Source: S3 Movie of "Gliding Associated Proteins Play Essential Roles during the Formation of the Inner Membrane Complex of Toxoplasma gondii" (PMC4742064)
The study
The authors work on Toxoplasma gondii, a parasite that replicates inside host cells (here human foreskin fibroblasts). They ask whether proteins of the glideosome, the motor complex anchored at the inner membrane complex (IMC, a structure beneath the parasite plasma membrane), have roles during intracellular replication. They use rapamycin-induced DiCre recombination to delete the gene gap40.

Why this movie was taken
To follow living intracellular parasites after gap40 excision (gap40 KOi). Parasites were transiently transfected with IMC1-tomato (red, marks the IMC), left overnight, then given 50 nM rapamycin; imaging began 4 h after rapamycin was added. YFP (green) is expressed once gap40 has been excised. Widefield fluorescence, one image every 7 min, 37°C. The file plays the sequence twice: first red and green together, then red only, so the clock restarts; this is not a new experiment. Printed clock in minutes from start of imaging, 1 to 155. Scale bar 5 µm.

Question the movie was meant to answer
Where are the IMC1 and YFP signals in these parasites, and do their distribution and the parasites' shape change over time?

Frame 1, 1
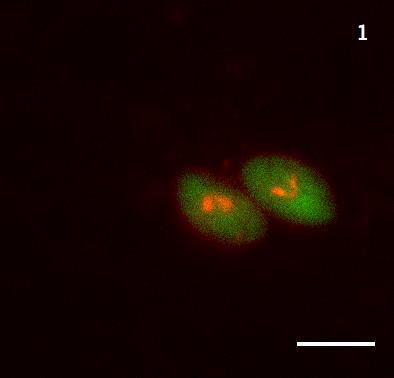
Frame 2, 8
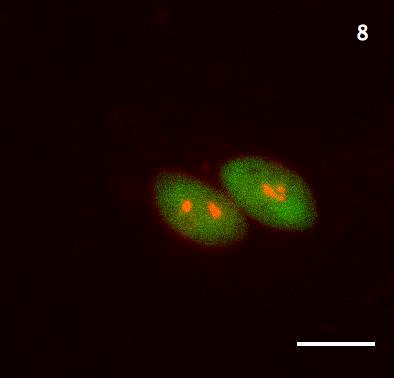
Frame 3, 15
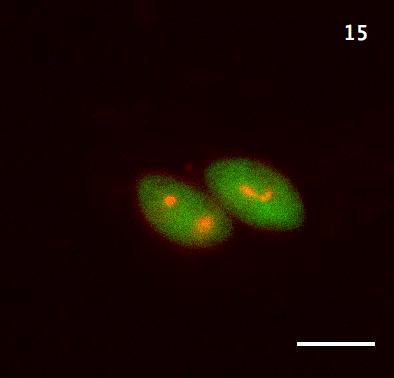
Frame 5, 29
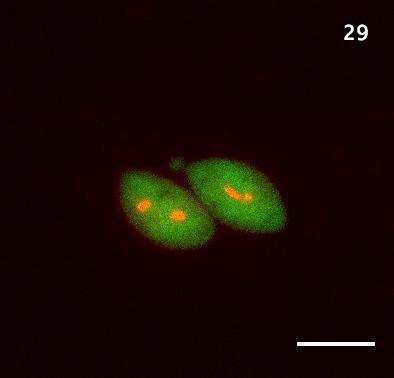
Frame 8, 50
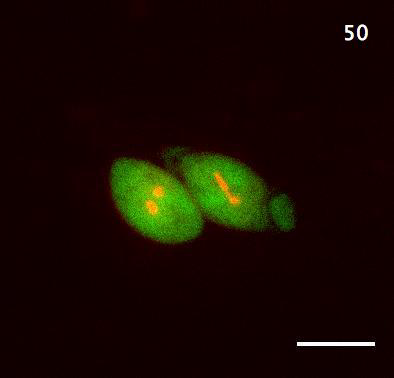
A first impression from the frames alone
A cleft body that has IMC1 from the start and gains YFP only later, suggesting cytoplasm passes into a shared residual body. In frames 1-3 a small IMC1-tomato speck sits in the cleft at a steady offset from the second parasite's end, with no visible YFP, although both parasites already contain YFP. By frame 5 a YFP-containing body occupies that place, and the red-only images (frames 28-29) show faint IMC1 at matching positions. The notes treated the speck as a stray aggregate and the YFP body as shed cytoplasm, without linking them. If they are one structure, it existed before the blebbing and received reporter protein afterwards. Sister tachyzoites are known to stay connected through a residual body, so a persistent or reopened bridge is a plausible guess. The alternatives are a new bleb pushing onto an old aggregate, or a focus change around frame 4.

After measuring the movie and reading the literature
Cytoplasm bleb forms at an old IMC1 speck
In one filmed pair of sister Toxoplasma cells, a tiny speck of skeleton protein sits in the notch between them and a green blister of parasite cytoplasm later swells up at that spot; the blister was already reported by the authors, and whether it and the speck are one structure, or the notch body is a shared remnant that filled, was not tested.

The tests that would decide this, a z-stack, a membrane or residual-body marker and photobleaching, cannot be run on these files. What follows concerns one event in one vacuole.

Two sister tachyzoites lie side by side, already green after gap40 excision. In the notch between them, near one pole of the second parasite, sits a diffraction-sized IMC1-tomato speck. It is well above background in frames 1-3 and travels with the drifting vacuole. YFP there is 1-2 units while the parasites are at 86-125. From frame 4 a green body appears at this place, reaching about 1.6 um by frame 7. In frames 5-7 the speck lies in or at the edge of it, in projection. The first reader's sequence is confirmed. Rising reporter alone does not explain it, since frames 3 and 5 have nearly equal parasites. Defocus at frame 4 does not either, because the speck is sharp before and after YFP arrives.

The step to "cytoplasm passes into a shared residual body" is untested. I favour a bleb meeting an old remnant. In frames 5-7 the body widens and keeps a constant brightness for its width, 0.040-0.042; the bleb at the far pole of the same parasite, with no speck, gives 0.040. Of four bleb sites, one has a focal IMC1 peak. Evidence against me: between frames 4 and 5 the body brightens far more than it widens, as a filling container would, though frame 4 is out of focus. A second control bleb gave 0.089 and the cleft body itself 0.064 at frame 10, both touching parasites. So the measure favours a bleb without settling it.

Transmitted light of the same vacuole (S4) shows a refractile granule about 1 um deeper in the cleft, present from frame 1 and nearly YFP-free to frame 6. Whether it is the residual body is unknown.

Sister parasites normally exchange soluble fluorescent protein within about 20 s to a minute, so an openly connected body should have been green from the start. The proposal needs a closed connection that opens; none was seen. Maternal IMC remnants after division are plausible, and the normal-replication movie shows IMC1 puncta at one pole of the budding pair.

The source paper arrows this body at 28 min in Fig 7a as plasma membrane separating from the IMC; the speck is visible there but unmarked. What is left as new is a spatial coincidence seen once: S1 lacks a cleft body, S2 has no YFP, and S4 is the same vacuole.

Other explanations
1. A pre-existing closed body (residual body or remnant carrying IMC1) that later receives cytoplasm, about 25%. For: co-location in frames 5-7; abrupt YFP entry; frame 4-5 brightening exceeds growth. Against: continued growth in frames 5-7; same size-brightness ratio as a far-end bleb; normal open bridges equalise soluble GFP/YFP within about 20 s to 1 min (PMC5375643, PMC5477499), so an open body should be green in frames 1-3. A closed bridge that opens is not excluded and not shown.
2. Focus or clipping hides a body already green, about 6%. For: frame 4 defocus; clipped green. Against: sharp speck without YFP (1-3) and with it (6); growth to frame 7.
3. Chance overlap at different depths, about 4%. Not testable without z. Against: co-movement and proximity.
4. Plasma-membrane reservoir (PMC12503318) filled by cytoplasm: a sub-case of the bleb or of rival 1; no membrane marker here.
Bleed-through: far-end blebs with YFP 60-76 give red 24-26 on background 18, too little and too diffuse for the focal speck.

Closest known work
Nearest: PMC4742064 (opened, source): same YFP body in the same vacuole, interpreted as plasma membrane/IMC separation. Left as new: only the prior IMC1 speck at that site, in one vacuole.
PMC5477499 and PMC5375643 (opened): cytoplasm shared between sisters through residual-body connections, by FRAP; there it is normal and constant, not delayed.
PMC6372287 (opened): FRM3 supports that exchange.
PMC4134349 (opened): maternal IMC leaves the residual body and is recycled; narrow bridge later lost. Makes a leftover IMC remnant plausible, does not show YFP entry.
PMC12503318 (opened): plasma-membrane reservoir before daughter budding in wild type; no cytosol filling or IMC1 speck in passages read.
PMC6344517 (opened): GAPM1a loss reduces rigidity; no cleft body in passages read.

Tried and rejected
Threshold-overlap channel registration gave dx -4 to -7 px, biased by red haze; edge-radius fits gave about 0 to -4 px, with outliers. The frame 4 speck fit failed and is not used. Speck candidates after frame 7 merge with parasite signal. Automatic bleb segmentation failed in frames 8-9, so controls were fitted at frames 7 and 10. Transmission shows no clear outline at the speck's place in frames 1-3, only small bright dots of unknown identity.

